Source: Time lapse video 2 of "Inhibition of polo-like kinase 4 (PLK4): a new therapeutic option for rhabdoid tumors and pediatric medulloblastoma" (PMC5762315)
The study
The authors treat cultured human paediatric tumour cells with CFI-400945, a small-molecule inhibitor of PLK4, a kinase that regulates centriole duplication, and test what this does to the cells.

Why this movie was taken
It is one of a pair comparing MON cells, a line from an abdominal rhabdoid tumour, in 100 nM CFI-400945 or in 0.1% DMSO (control). This file is most likely the drug-treated one, but no label in the frames confirms it. Cells grew overnight in a glass-bottom dish, and imaging began immediately after treatment medium was added. Single field, brightfield, 20X objective, no fluorescent marker, so grey levels report only cell outline and relief. One image every 6 min for 48 h at 37°C, 5% CO2, with repeated frames in the file. No clock or scale bar; black bands at left and right are padding.

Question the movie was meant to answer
How do individual cells behave over two days in this medium, including their shape, attachment, size and any divisions?

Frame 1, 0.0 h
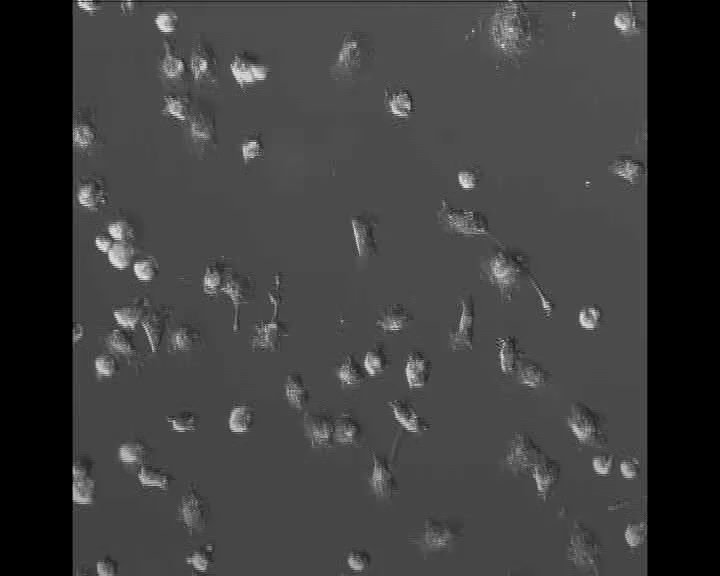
These are rhabdoid tumour cells, a type that typically lacks the chromatin remodeller subunit SMARCB1, growing as single adherent cells. Each cell grips the dish through integrin adhesions and spreads or extends processes using actin and microtubules. To divide, it normally duplicates its centrioles once, under PLK4 control, rounds up, builds a bipolar spindle, then splits and respreads. Inhibiting PLK4 disturbs centriole number; in other cells CFI-400945 has also caused failed cytokinesis and polyploidy, partly perhaps through Aurora B. Centrioles and DNA are invisible here, so the movie can test only the consequences: rounding, division, enlargement, migration or death.

At the start the population is sparse and mixed, with ample free surface. Many cells have spread into low, granular shapes, and several are elongated or send out long thin processes, one ending in a swollen tip, so their adhesion and cytoskeleton are working. Others are compact and round, singly or clustered; these could be mitotic, incompletely attached after plating or unhealthy, and one frame cannot decide. One cell near the top is already much broader than most, so large size is not by itself a treatment effect. With medium just added, this is probably close to the pretreatment baseline.

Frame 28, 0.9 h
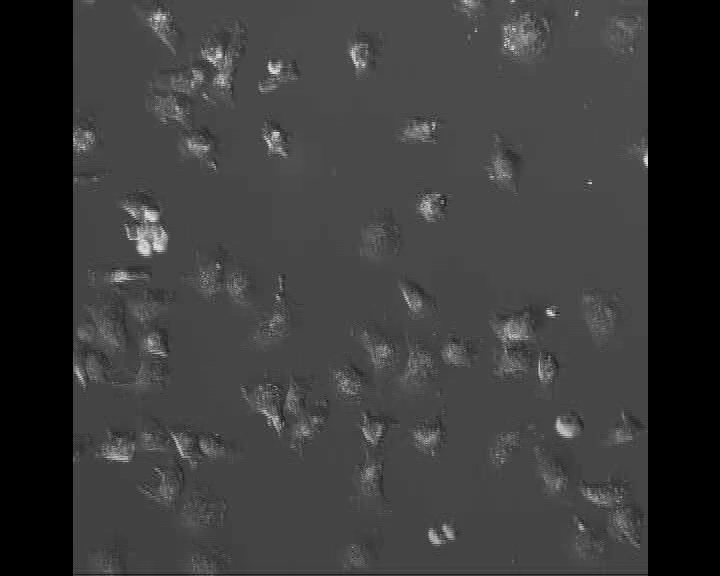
The cells are spreading and crawling vigorously, and three rounded cells begin to pinch in two, though none certainly separates. Most of the initially round cells flatten within half an hour, so they were mostly viable cells still settling or respreading, perhaps after the medium change. Actin-driven protrusion and new integrin adhesions probably power this. One such cell elongates, moves beside its neighbours while its forked tail stays anchored, then pulls the tail in. The cell with the long swollen-tipped process withdraws early, leaving the tip behind as a membrane fragment.

Near the lower edge, a spread cell rounds by 0.5 h and forms two adjoining lobes at 0.9 h, as in mitotic rounding followed by furrowing; the lobes still touch. At the left, two round cells also pinch into two lobes around 0.3 h. One pair stays packed in the bright cluster; at the other site a single bright body remains beside a spread neighbour by 0.6 h, so its furrow may have closed again. Another cell has just rounded at the right. If CFI-400945 is present, dividing cells probably already had their centrioles, so an early furrow does not argue against PLK4 inhibition.

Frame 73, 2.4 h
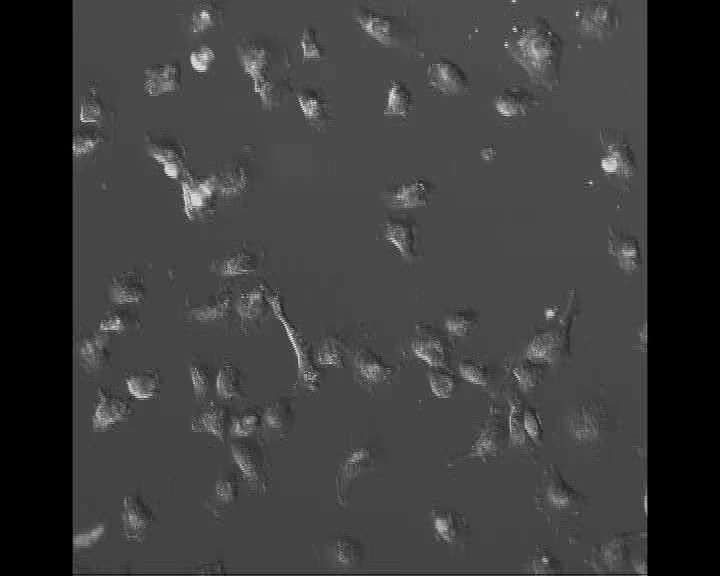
The cells keep crawling and exchanging neighbours, so adhesion and actomyosin contraction remain active. One leaves a lower cluster behind a broad, lamella-like front, reaches a tailed neighbour by 1.7 h, then thins into a long strap over the next 0.7 h. Its two ends probably stay anchored while it pulls itself apart lengthwise. The upper-left cluster disperses, and the compact bright group at the left begins to loosen, showing that at least some of its cells can spread.

The furrow near the lower edge regresses: the two lobes still touch at 1.0 h, merge into one body by 1.1 h, and by 2.4 h that body is one still-humped cell with a broad spread margin. A regressed furrow would leave a binucleate cell, though the nuclei cannot be seen. The rounded cell at the right stays spherical for about 0.8 h, from 0.9 to 1.6 h, and then respreads as one without forming a furrow. Aurora B inhibition could explain such failures, but neither nuclei nor treatment is confirmed.

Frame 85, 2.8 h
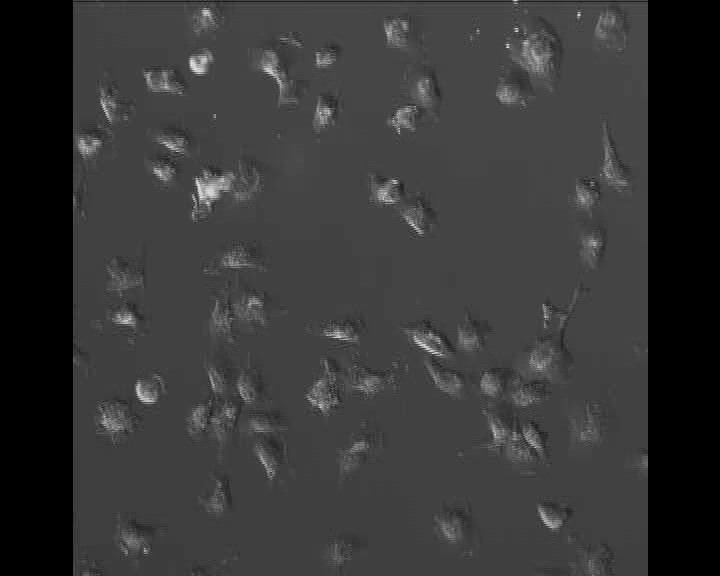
The strap-like cell releases its rear and pulls itself into one body. Its upper end lets go within about 6 min of 2.4 h, the cell is half as long by 2.5 h and compact by 2.6 h, then it spreads again with ruffled edges beside its lower neighbours. Such fast recoil supports the earlier idea that adhesions at both ends held a cell under actomyosin tension, and that the upper ones failed first. No second cell is left behind, so this was migration rather than division.

Elsewhere, bright round cells continue to attach. One lying against a spread neighbour at the right edge moves clear and flattens while that neighbour draws out into a tailed shape, and another flattens as it parts from the compact left cluster. At lower right, a spread cell contracts into a compact body by 2.8 h, and one at lower left stays round. Either could be entering mitosis, but retraction is equally possible. No cell clearly divides, enlarges or dies here, so nothing yet points to a drug effect.

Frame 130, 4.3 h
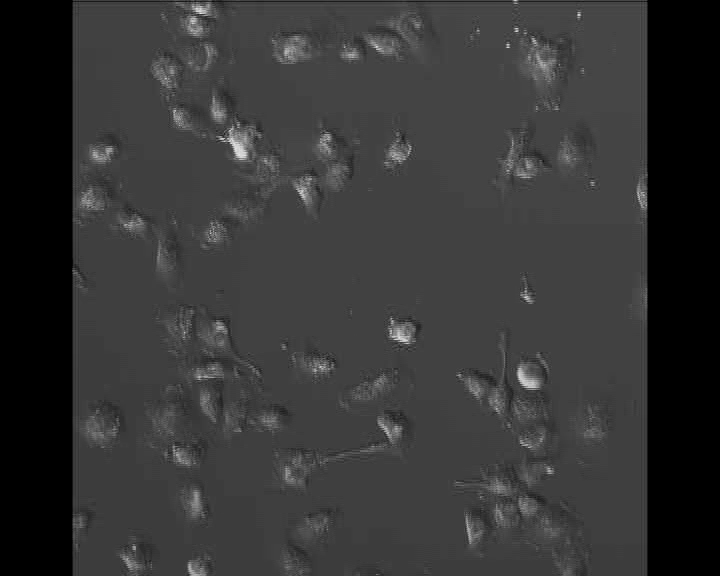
Several cells now round up fully and then flatten again, and the three that can be followed clearly do so without furrowing or dividing. An isolated spread cell near the centre is a smooth sphere from about 3.0 to 3.7 h, then respreads as one cell, and is briefly compact and ruffled again near 4.2 h. At lower left, the cell that has been round since 2.4 h flattens by 3.5 h, while its neighbour, round by 3.3 h, stays so until about 4.1 h and respreads singly. The lower-right cell rounds too, favouring mitosis over simple retraction, but it flattens into a cluster where daughters cannot be counted.

Smooth rounding lasting about 40–60 min suggests mitotic entry, then exit with failed cytokinesis. That fits Aurora B inhibition better than centriole loss, which should take more cycles, but unseen chromosomes leave this a guess. A large cell in the right cluster has just rounded.

Migration continues: two lower-central cells draw apart, still joined by a long strand, probably a stretched process.

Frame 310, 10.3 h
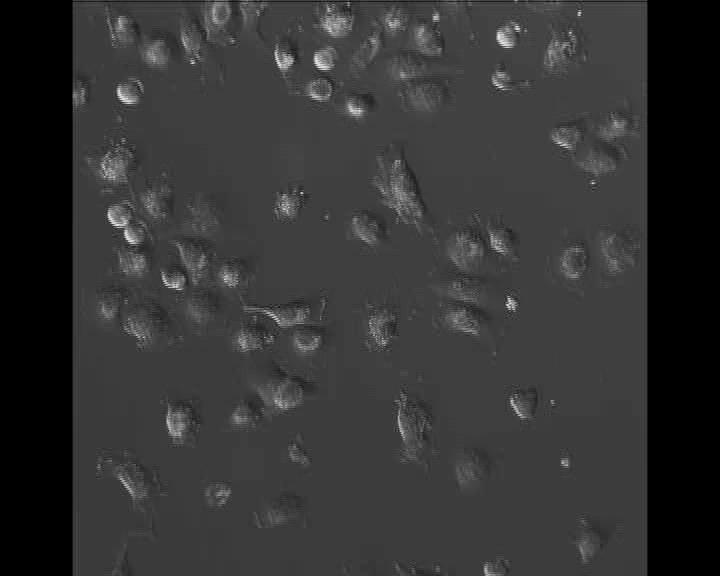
The cells migrate through many cell diameters and, from about 7 h, more of them round up: one obvious smooth sphere at 4.3 h, about four at 8.3 h and roughly eight at 10.3 h. Those that can be followed to the end stay spherical for about an hour and respread as one cell without a furrow, including the large sphere in the right cluster (4.3–5.2 h), an isolated cell left of centre (7.5–8.4 h) and one near the right edge (8.4–9.4 h). This suggests that more cells are entering mitosis and leaving it undivided. The touching pair at the upper left is not a pair of daughters: one flat cell rounds at 9.6 h, its neighbour at 10.0 h, and the two then drift together. The raised number is therefore repeated short rounding, not yet a lasting arrest.

The strand between the lower-central cells roughly doubles in length by 6.3 h and is gone by about 7 h. It was probably either a stretched tether or a persistent intercellular bridge. The large cell at upper right crawls toward the centre behind a curved lamella and stays undivided. A small attached body near the right cluster shrinks without travelling, probably a cell fragment or a dying cell.

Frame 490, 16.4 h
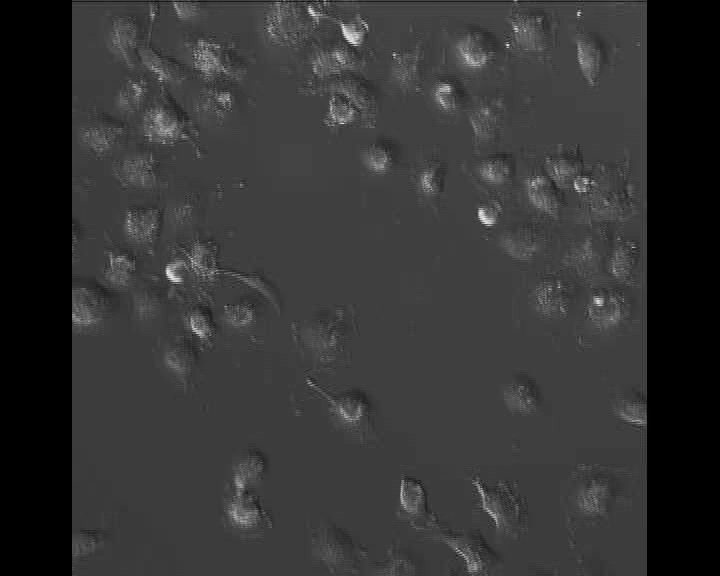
The rise in rounded cells does not persist: about eight smooth spheres at 10.3 h fall to one or two by 12.4 h, reappear briefly around 14.4 h, and number about three now. Each sphere that can be followed flattens as one cell after about 1.0–1.4 h, with no furrow, so the cells are probably passing through mitosis without cytokinesis rather than accumulating in it. The upper-left pair flattens by 10.7–10.9 h as the two separate cells that had rounded there.

A particularly large cell near the top right is spherical from about 14.0 to 15.3 h, ruffled at 15.4 h and broad at 16.4 h, still single. This fits mitotic exit without cytokinesis, although its nuclei are unseen. The broad migrating cell, probably the same one throughout, travels from the centre to the top undivided.

The cells vacate much of the centre, some trailing thin, slowly released tails, so motility persists. At the right, a spread cell carries a small bright body, probably adhering or engulfed debris.

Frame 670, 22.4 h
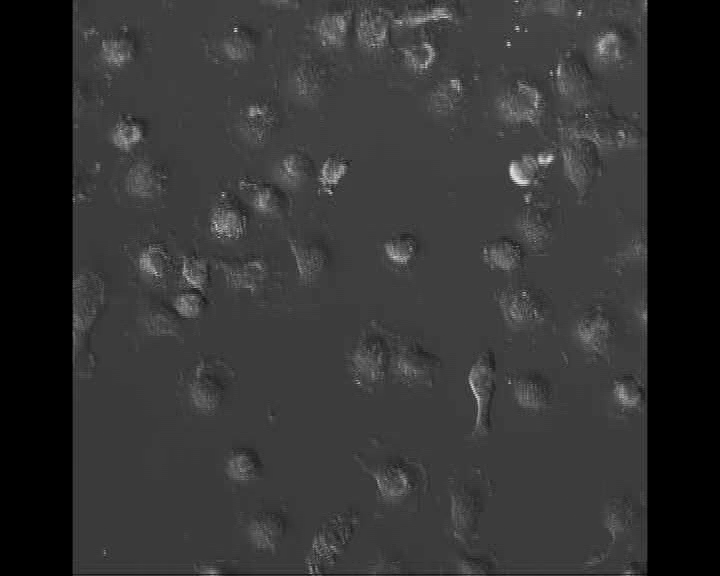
The cells remain motile and adherent, with no visible build-up of mitotic or dying cells. They now refill the centre they vacated before 16.4 h. At the left, a ruffled cell puts out several processes at 19.4 h, is compact by 20.4 h with thin remnants behind it, and travels on behind a trailing tail. Repeated protrusion and actomyosin-driven retraction probably drive this. The joined lower-left cells separate as the lower one crawls out of the field, trailing a swollen-tipped strand, while its partner stays small and compact.

Rounding goes on one or two cells at a time. Near the top, three cells become spheres in turn, at about 17.5–18.7, 18.8–19.7 and 19.6–20.9 h, and each flattens as one cell without a furrow, which again fits mitotic exit without cytokinesis. The large cell near the top right and the broad cell left of centre stay single, although their nuclei are unseen.

In the right cluster, another large sphere has been round since about 21.6 h. The small bright body beside it was there hours earlier, so it is not a daughter.

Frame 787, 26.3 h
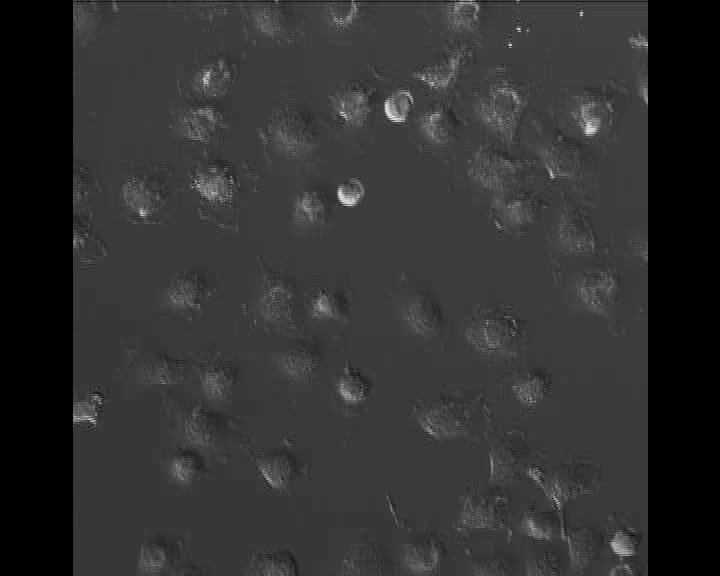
Cells continue to round and respread without forming daughters. The sphere in the right cluster flattens by about 22.7 h while its small bright neighbour persists, supporting debris or a fragment rather than a sister cell. Right of centre, the tailed spindle cell pulls in at 22.4 h, stays spherical for about 0.9 h and is flat and single by 23.7 h. One member of the neighbouring pair rounds at 23.1 h and flattens by 24.0 h, and the local group stays at four cells. A cell at the left is spherical from 23.4 to 24.4 h and also flattens singly. None shows a furrow, which fits mitotic exit without cytokinesis, but chromosomes are unseen.

Near the top, a broad granular cell rounds by 25.0 h and remains spherical at 26.3 h, outlasting most earlier episodes of about an hour. Its longer rounding could reflect mitotic delay. A ruffled cell below it rounds by 25.5 h and is still round.

Motility persists: at upper right, a cell stretches into a taut strand that disappears by 24.4 h, while spread cells with long processes gather at lower right. The large top-right cell remains undivided.

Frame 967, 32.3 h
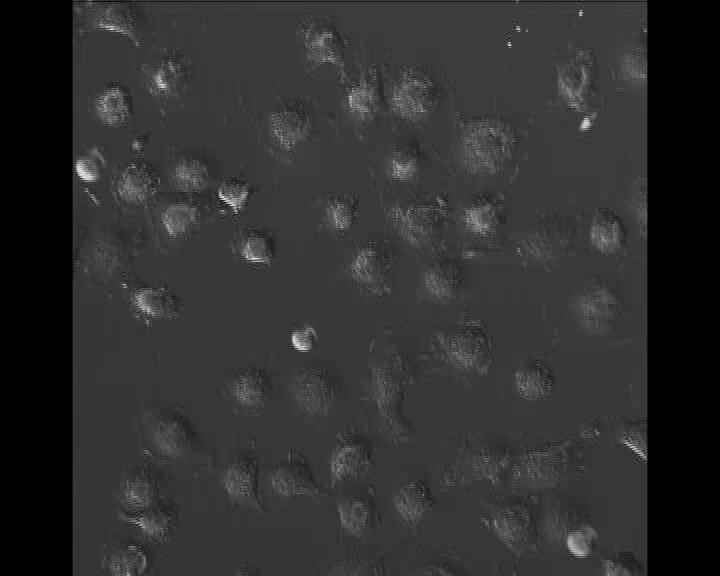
Cells repeatedly round and then respread as one, with no furrow in those that can be followed, which makes mitotic exit without cytokinesis more likely, although the nuclei are unseen. The sphere near the top flattens at about 26.4 h beside its neighbour, and both remain as the same two cells at 32.3 h. The ruffled cell below it also reattaches undivided but stays compact as it crawls left.

At the right, a spread cell forms a large sphere at 26.7–27.4 h, is flat at 28.3 h and has a wide lamella by 30.3 h. Cells at lower left (27.3–28.2 h) and upper right (29.1–30.3 h) also round, then flatten without a sister. Left of centre, a cell round since about 30.8 h is still spherical, so exit may be slowing. If these are failed divisions, the cells should be gaining DNA, and centrosomes too if their centrioles still duplicate; Aurora B inhibition could do this, but treatment is unconfirmed.

The large top-right cell remains undivided. Nearby, a cell crawls off and leaves a small bright body behind, so that body was adhering rather than engulfed. No cell clearly dies.

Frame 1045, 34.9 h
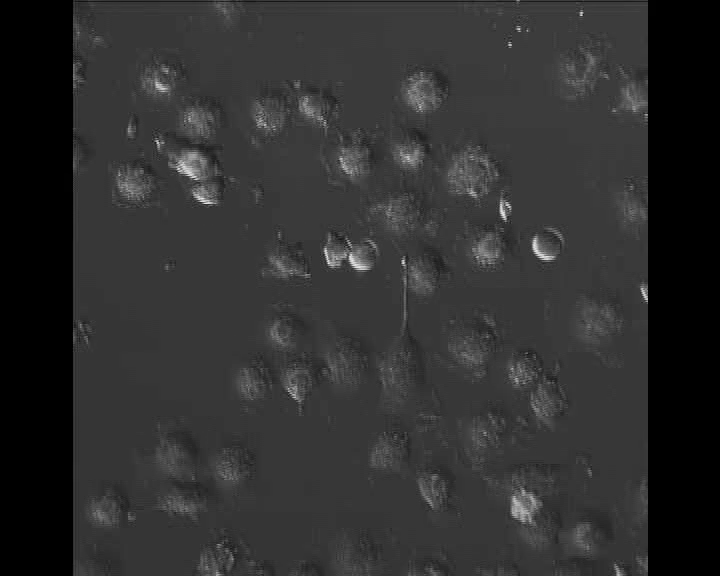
One rounded cell at lower right fails to respread and begins to bleb violently, the first sign here that a rounding can end badly. It joins an existing sphere by 32.6 h, making a false "daughter pair", and stays smooth until about 34.2 h. It then breaks into bright bulges at 34.4 h and is a lumpy mass at 34.9 h, as in death during or just after a long mitosis, although blebbing cells can recover. The other sphere flattens singly by about 34.6 h, shedding a small fragment.

Elsewhere rounding still ends in one cell. At upper right, a ruffled cell is a sphere by 32.7 h, is ruffled again by 33.6 h and then spreads broadly. The sphere left of centre flattens singly at about 32.6 h after some 1.7 h. Near the centre, a compact migrant from the left cluster reaches a spread cell that becomes spherical by 34.4 h, so this touching pair is not a division either. At the right, a thin, broad cell becomes a large sphere by 34.4 h.

The strap-like central cell reverses direction: its lower tail disappears, then its body withdraws downward from a stationary swollen tip. That tip is probably still adhesive, keeping the trailing process taut.

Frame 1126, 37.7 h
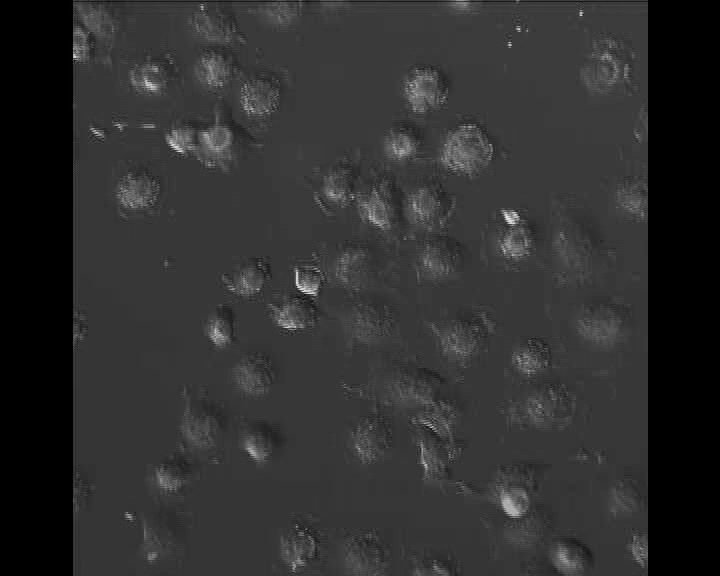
The blebbing cell at lower right does not recover: it bulges until about 35.7 h, then condenses by 36.2 h into a small bright round body that is still unspread at 37.7 h. Death following a long rounding is the likeliest reading, although no death marker is present.

Most other rounded cells come out as one body. The sphere beside the compact migrant flattens by 35.4 h, while the migrant moves off unspread, confirming that this pair was never two daughters. The large sphere at the right also collapses by 35.4 h and spreads into a very thin, broad cell. At lower left, another cell rounds by 35.8 h, stays spherical through 37.4 h and is only flattening at 37.7 h, longer than the early episodes of up to an hour. This probably reflects slow mitosis followed by failed cytokinesis, but DNA is unseen.

Motility remains strong. The strap-like cell frees its swollen tip and absorbs its tail by 35.4 h, then spreads wide lamellae. At upper left, a cell extends several long processes until 37.2 h, then recoils, leaving bead-like membrane fragments along one track, so contraction apparently outpaced adhesion release. The large top-right cell remains undivided.

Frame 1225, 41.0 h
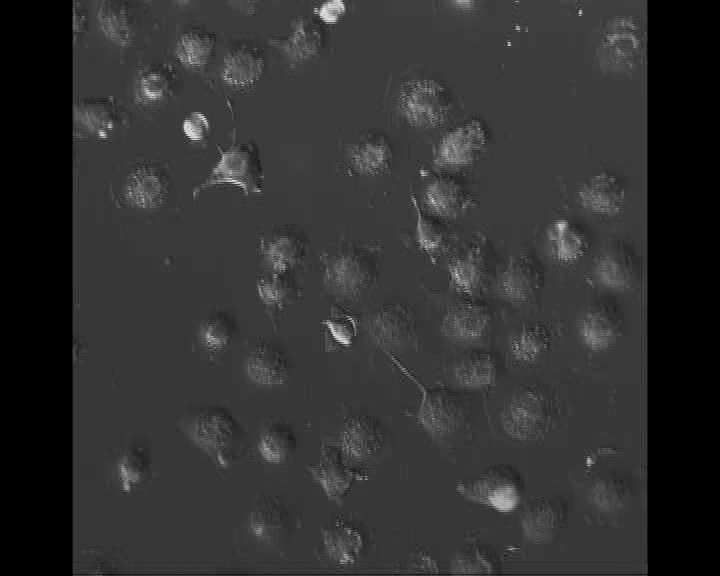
The cells continue to round, respread and crawl without daughters, and a second one blebs instead of respreading. At the top edge, a spread cell rounds at about 39.5 h, turns lobed and bright by 39.9 h and condenses into a compact bright body by 41.0 h, the same sequence as the lower-right cell earlier. Both are probably dying after failed mitosis, though no marker shows it. The lower-right body stays round and bright against a spread cell throughout.

Right of centre, a spread cell is a smooth sphere from about 38.7 to 39.6 h and flat by 39.9 h. It shows no furrow, which again fits mitotic exit without cytokinesis, though nuclei are unseen. The slow lower-left cell flattens singly by 38.2 h, then is compact again by 39.9 h. The touching pair left of centre meets by migration, so it is not a division.

At upper left, the recoiled cell repolarizes, building a broad front by 40.4 h and drawing out a tail behind it, while its neighbour becomes a sphere by 40.1 h. Actin protrusion with delayed rear release probably drives this.

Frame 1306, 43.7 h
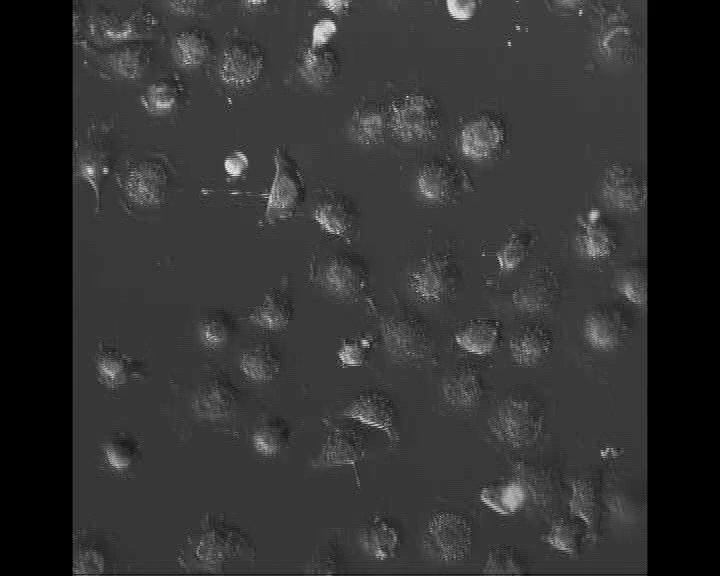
The cells still round and respread singly. At lower right, a thin, flat cell becomes a large smooth sphere by 41.9 h, is flattening by 42.8 h and is again one thin cell by 43.2 h. Nearby cells arrive by crawling, so the crowding there is not division. This fits mitosis ending without cytokinesis, though nuclei remain unseen.

Motility is strong. The repolarized upper-left cell abandons its upper tail, leaving a remnant, then turns and advances behind a broad crescent-shaped front, with a taut, beaded tail still anchored behind. A cell from the pair below splits off, touches it and moves on, so contact does not stop migration.

The small sphere beside it stays round while moving more than a diameter, suggesting weak adhesion as much as mitotic delay. The lobed cell at the top remains bright, making death or poor attachment likelier than brief mitosis. Near the centre, a compact cell gains a small bright companion by 42.8 h, probably a fragment or debris and too small for a daughter.

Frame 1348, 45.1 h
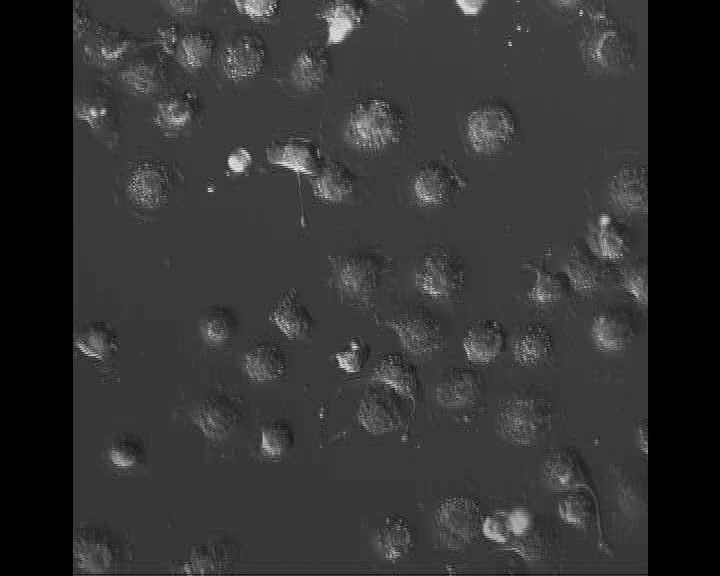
Two cells near the top appear to fuse. A smaller and a larger granular cell, separate for many hours and still apart at 43.6 h, touch at 43.7 h, share one outline by 43.9 h and form one large round cell by 44.2 h that stays single. Its outline covers about as much dish as the two together at the moment they merge. Cell fusion fits best; one cell lying over or entering the other is possible without visible membranes or nuclei. Either would add to size without any division.

Elsewhere the cells mostly migrate and change neighbours. The crescent-shaped cell at upper left frees its beaded tail by 43.9 h, leaving a remnant. It then turns roughly a quarter circle and by 44.9 h has a new front toward the top and a new swollen-tipped tail behind. Its polarity, probably set by Rac-driven protrusion and rear contraction, remains labile. At lower right another cell crawls away from a similar anchored tail and seems to pick up nearby bright debris.

The persistent round body at lower right shows small lobes and shifts about a diameter alongside a thin crawling cell. Weak attachment of a dying cell now seems likelier than mitotic arrest.

